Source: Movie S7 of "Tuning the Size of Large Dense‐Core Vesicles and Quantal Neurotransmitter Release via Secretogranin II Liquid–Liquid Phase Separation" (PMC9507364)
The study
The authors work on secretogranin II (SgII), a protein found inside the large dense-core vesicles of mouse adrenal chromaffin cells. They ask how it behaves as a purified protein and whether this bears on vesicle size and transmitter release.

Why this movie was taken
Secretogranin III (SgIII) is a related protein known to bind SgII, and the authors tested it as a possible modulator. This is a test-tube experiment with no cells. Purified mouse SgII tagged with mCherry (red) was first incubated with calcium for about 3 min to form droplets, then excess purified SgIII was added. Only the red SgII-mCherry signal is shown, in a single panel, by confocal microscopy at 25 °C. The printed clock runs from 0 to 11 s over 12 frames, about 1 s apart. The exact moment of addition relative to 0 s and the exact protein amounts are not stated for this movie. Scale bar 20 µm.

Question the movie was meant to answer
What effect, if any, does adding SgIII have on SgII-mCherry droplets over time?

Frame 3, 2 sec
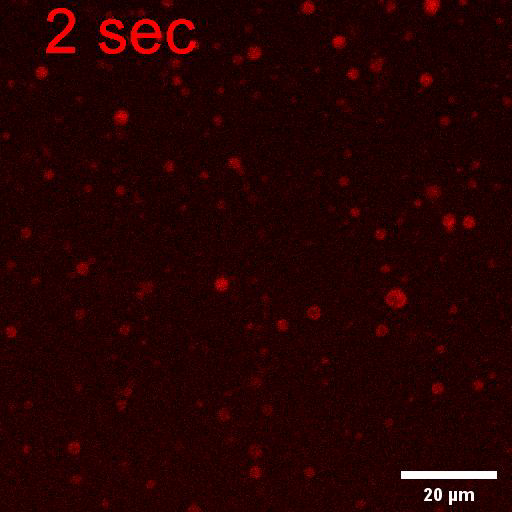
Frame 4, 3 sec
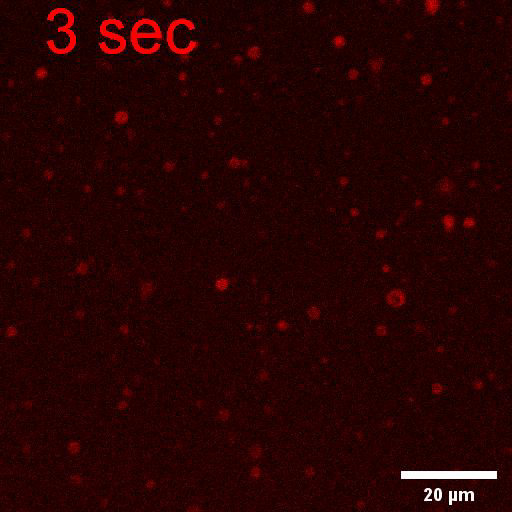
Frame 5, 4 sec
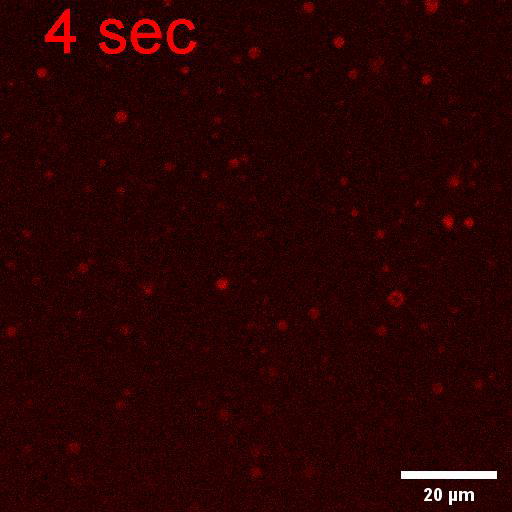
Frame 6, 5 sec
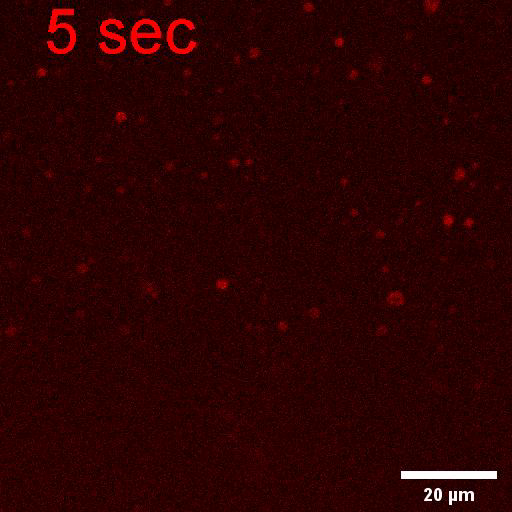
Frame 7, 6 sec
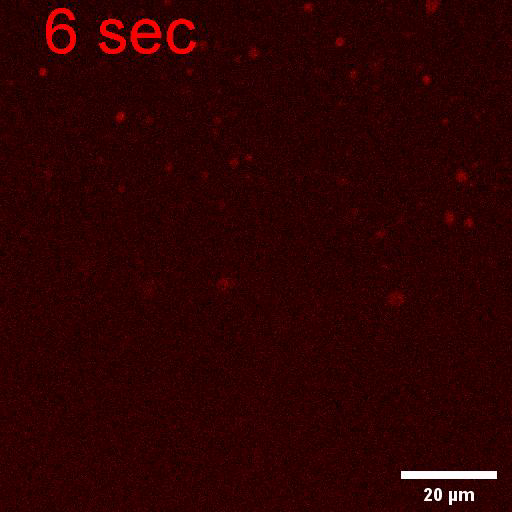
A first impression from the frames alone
Largest SgII droplet hollows from within, then refills to a dim uniform disc before vanishing. Seen: the droplet is mottled at 2 s, has a dark core inside a brighter shell at 3–4 s, a less clear core at 5 s, and is a dim, soft-edged disc at 6 s and gone at 7 s. Established: simple dissolution from the surface should leave the centre brightest, and other condensates form vacuoles when conditions change quickly. Inference: SgIII or a calcium change may have penetrated the dense phase and driven internal phase separation faster than SgII could diffuse out. Alternatively, unlabelled SgIII could occupy the core, giving a short-lived layered SgII/SgIII droplet. The two readings imply very different roles for SgIII.

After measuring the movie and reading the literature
One protein droplet turns hollow while dissolving
In one recording, after a partner protein was added, the largest of 36 measured secretogranin II droplets lost its bright centre faster than its rim and looked like a ring for about two seconds, before the rim faded to match and the droplet vanished; the cause is untested.

What is untested comes first. SgIII carries no label, there is one optical plane, one SgIII movie, no buffer or calcium-only recording, and no dissolution of matched speed. The shape can be checked; its cause cannot.

Purified SgII-mCherry droplets vanish within about 8 s of the start of this recording. The first reader said the largest hollows, refills and disappears. The hollowing holds for that droplet, 1 of 36 measured. It is evenly bright at 0-1 s, then its centre sits at about 48 grey levels above background against about 80 in the rim at 3-4 s, with the difference gone by 6 s. Saturation does not explain this. Codec-block edges do shape parts of the rim, but filled discs simulated at the same position never gave the contrast, 0 of 2,000, though the real codec is unknown. The best support is the paper's Fig 6B, encoded separately, which shows the same ring. Two other droplets have a dark core for one frame; one is the boxed droplet of Fig 6B and looks ringed there too. The remaining 33 do not ring.

The refilling is not there. The centre stays flat from 3 to 6 s while the rim fades to meet it and total signal falls.

By 3 s the centre lost 76% of its signal and the annulus 60%, while diameter fell 14%. This is not erosion of an otherwise unchanged droplet. Undisturbed SgII moves slowly: bleached droplets without SgIII refill over minutes, from the rim inwards (Movie 4; Fig 4D). I infer that the interior was altered, most likely by a composition change too fast to equilibrate through the surface, leaving an SgII-poor centre (about 55%). A slower-dissolving skin and an optical or wetting effect stay open at about 15% each.

Two comparisons limit the SgIII reading. Hexanediol dissolves large droplets without a ring, but far more slowly, so speed and chemistry are not separated. Movie 4 also develops a weak ring, ratio about 0.87, without SgIII, so a rim brighter than the core is not in itself a mark of SgIII. Excess mCherry leaves droplets intact (Fig S8D), against simple dilution. Low SgIII shows filled droplets (Fig S8C).

The authors print the ring and describe only gradual disappearance. The nearest paper opened, PMC8894376, reports dissolution through hollow forms with excess RNA but not salt; PMC9908939 explains dilute pockets after quick changes, especially in large condensates. What remains new is a single granin example. Two-colour z-stacks with graded addition speed and a buffer control would decide it.

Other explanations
1. SgII-SgIII skin that dissolves more slowly than the interior: about 15%. For: Kd 21.4 nM. Against: rim also fades within 3 s; no SgIII label.
2. Optical or geometric (wetting, lifting from the glass, fluid pocket beneath, lensing in one plane): about 15%. Neighbours stay sharp and the droplet was filled at 0-1 s, but no z-stack exists.
3. Compression or noise: about 5% for the large droplet; roughly 40% for the one-frame cores as seen in the movie alone.
4. Unlabelled SgIII-rich core: about 5%. No SgIII signal, so no evidence either way.
5. Imaging bleach with rim-first replacement, as in Movie 4: about 3%. Replacement there takes minutes, total signal here only falls, and mCherry-treated droplets held intensity for 20 s (Fig S8E).
6. Saturation: under 2%.
Trigger rival, not exclusive of the above: dilution, calcium or buffer change. Excess mCherry 1:4 left droplets intact (Fig S8D), against dilution; the SgIII buffer's effect on calcium is not shown. A pure speed effect is not separated from SgIII chemistry.

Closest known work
Nearest, opened: PMC8894376. Excess RNA gives prion/alpha-synuclein droplets 'a non-monotonic dissolution via multiphasic hollow condensates'; salt dissolves them monotonically. Same: an excess binding partner, hollow forms on the way to dissolution. Different: RNA and charge inversion, hollow forms lasting long enough for FRAP, many droplets; here two proteins, 2-3 s, one droplet. Left as new: one granin example, not a new principle.
PMC9908939 (opened): quick composition change opens dilute pockets, more in larger condensates, including stress granules given extra RNA. Different: many pockets, no complete dissolution, no granins.
PMC10275875 (opened): vacuoles in enzyme-cut DNA droplets; minutes-long growth and popping.
PMC9526250 (opened): chromogranin phase separation; no hollow droplets in the passages searched.
PMC10870063, PMC12594852 (openings only): vesicle-like coacervates and hollow FUS-ERG/DNA co-condensates.
No SgII-SgIII droplet paper other than the source was found.

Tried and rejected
Measurements against the reading: 33 of 36 droplets never ring; codec-block edges shape parts of the rim; bleached droplets without SgIII develop a weak ring, ratio about 0.87; refilling absent; dissolution time not related to droplet area (rho 0.27, p 0.11) and only weakly to vertical position (rho -0.35, p 0.036, uncorrected), so no size rule and no clear SgIII front. In simulation, a strong-compression codec can also hide a ring, so absence in small droplets is weak evidence. Rejected as causes of the large ring: saturation, drift, compression alone.

